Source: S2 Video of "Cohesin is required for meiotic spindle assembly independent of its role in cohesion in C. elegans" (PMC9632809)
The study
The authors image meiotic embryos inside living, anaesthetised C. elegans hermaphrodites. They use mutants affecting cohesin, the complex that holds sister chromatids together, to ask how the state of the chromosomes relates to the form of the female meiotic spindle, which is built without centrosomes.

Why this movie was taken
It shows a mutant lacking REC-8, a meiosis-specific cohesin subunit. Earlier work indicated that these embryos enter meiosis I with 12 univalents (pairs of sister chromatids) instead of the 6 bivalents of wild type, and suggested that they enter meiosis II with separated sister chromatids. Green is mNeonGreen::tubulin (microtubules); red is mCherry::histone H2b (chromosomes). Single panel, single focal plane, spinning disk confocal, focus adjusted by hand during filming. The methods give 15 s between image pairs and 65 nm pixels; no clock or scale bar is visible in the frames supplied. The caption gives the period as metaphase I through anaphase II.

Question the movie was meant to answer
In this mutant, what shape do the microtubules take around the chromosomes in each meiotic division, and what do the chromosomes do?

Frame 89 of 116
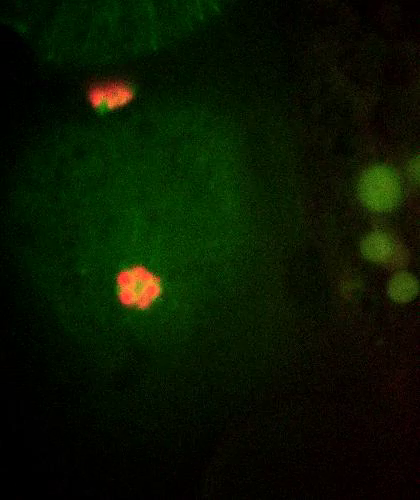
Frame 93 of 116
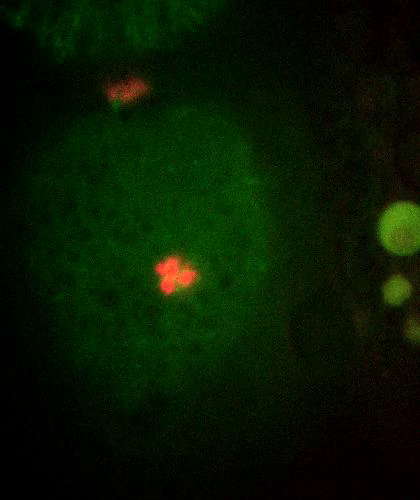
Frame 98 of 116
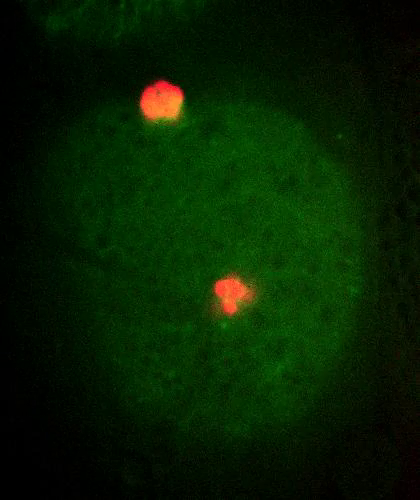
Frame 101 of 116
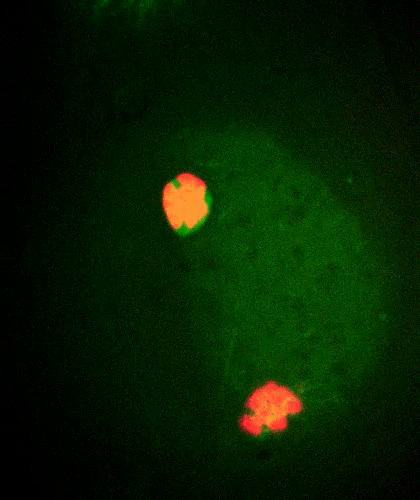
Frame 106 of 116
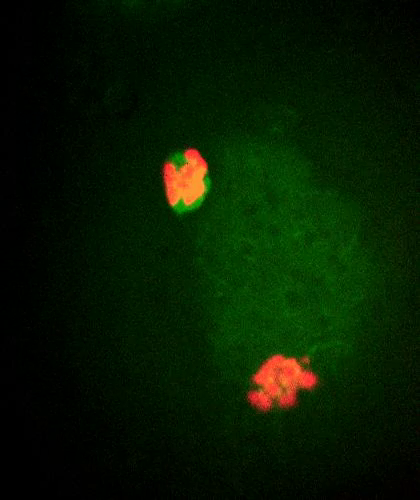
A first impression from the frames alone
MII microtubules shrink and fade with no visible second segregation. Seen: the mesh draws in to the chromosome outline by frame 89 and is faint by frames 93-101. The histone mass stays together and condensed to frame 116, with no two sets and no midzone, unlike anaphase I. Inference: the egg may pass through anaphase II timing without a structure able to separate chromosomes, so all retained chromatids stay in the egg. That the disassembly is cell-cycle timed is inferred, because no anaphase marker is present.

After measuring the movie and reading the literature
Second egg division fails in rec-8 worms
In this one mutant worm egg the microtubules around the chromosomes shrink and fade at the second division while the chromosomes gather into one clump instead of splitting in two, as the source paper already reports for 8 of 8 embryos.

What this movie cannot test comes first: with one plane and no cell-cycle or membrane marker, it does not show that every chromatid stays in the egg, nor why the microtubules disassemble.

What it shows is clear. In the one rec-8 embryo filmed, chromatids at meiosis II sit scattered in an amorphous microtubule cloud. From frame 84 the cloud contracts and draws them into one cluster. Tubulin around the chromatin falls from 2.7 to about 1.3 times local cytoplasm by frames 96-99, and its absolute signal falls too. Cytoplasmic signal does not dim, so bleaching is not the cause.

No second segregation is seen. A test for two masses stays at 0.00-0.21 in 31 of 31 frames from 86 to 116. It reaches 1.00 at anaphase I in this movie and at anaphase II in the control, though it missed two control frames where tracking drifted. In 30 of 30 frames from 87 to 116 the field holds exactly two histone objects, the egg mass and the first polar body, while focus moves to the embryo's cap.

Some measurements complicate the account. At frame 101 focus and display jump, and tubulin signal rises again before falling. Green there follows red, so bleed-through and residual microtubules cannot be separated. The mass grows 39% after 101, but the polar body shrinks at the same time, so focus may be responsible. Neither persistent condensation nor decondensation is established.

There is no second rec-8 movie. In both related mutants, S3 and S4, the meiosis II cloud also collapses onto one mass; the control divides. S3's test value rises to 0.48 as its mass flattens, and one dim S4 frame gives 1.00, but the images show one body. The S4 mass later becomes one round nucleus, so that embryo's cycle moved on.

The reader's inference matches the authors' own. They report that chromatids 'did not segregate into two masses', and that shrinkage with wild-type-like timing argues against a cell-cycle block. Fig 1C labels the stage 'Anaphase II (no chromosome separation)', 8/8 embryos, and continues to pronuclear formation. Fig 5B shows AIR-2 spreading at rec-8 anaphase II. Figs 2 and 3 extend the failure to related mutants. The missing second polar body was earlier work cited by the paper, which I did not open.

Observation confirmed in 1 of 1 embryo; interpretation supported mainly by the paper's 8/8; nothing new remains.

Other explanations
1. A second set or polar body out of plane (about 4%). For: single plane, hand focus; not excludable without a z-stack. Against: exactly two histone objects in 30/30 frames while focus sweeps to the cap; 8/8 in the paper; no second polar body per earlier work it cites.
2. Bleaching or focus produces the fading (under 5% as the full explanation). Against: both the ratio to cytoplasm and absolute green fall, with cytoplasm not dimming. Focus does contribute and explains the 100/101 jump.
3. Arrest with depolymerisation (about 3%). Against: pronuclear stage in Fig 1C; nucleus in S4. This movie alone cannot exclude it, as the late area growth may be focus.
4. Whole set expelled, as can occur in klp-18 oocytes (about 2%). Against: the mass lies within egg cytoplasm at 108-116; at 101-106 it sits at the edge of the section, which is ambiguous.

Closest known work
PMC9632809 (source, opened): the same result, same strain, this very movie, 8/8 embryos. Nothing is left as new.
PMC4174578 (opened, passages): rec-8 sisters held by COH-3/4 segregate equationally at anaphase I. Differs: passages read do not describe MII microtubules.
PMC7571700 (opened, passages): klp-18, mei-1 and cls-2 oocytes with defective spindles; klp-18 can still extrude a polar body without bipolarity. Differs: other genes, meiosis I.
PMC4758955 (opened, passages): wapl-1 second polar body extrusion defects. Differs: a second set does form.
Not opened: the source's ref 23 (probably Severson 2009, inferred; not found by search), cited there for the single polar body in rec-8.

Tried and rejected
Automatic tracking of main frames 100-109 followed the wrong object (values 0.82-0.89 in a check are not the egg mass) and was replaced by seeded tracking of every frame. Comparing areas across the 100/101 focus/display jump: rejected. Late area growth as proof of decondensation: withdrawn, because the polar body shrinks as the egg mass grows, as a focus shift would give. Green on the mass after 101 as persistent microtubules: undecided, correlates with red. Hidden second histone set: searched whole field, none found.

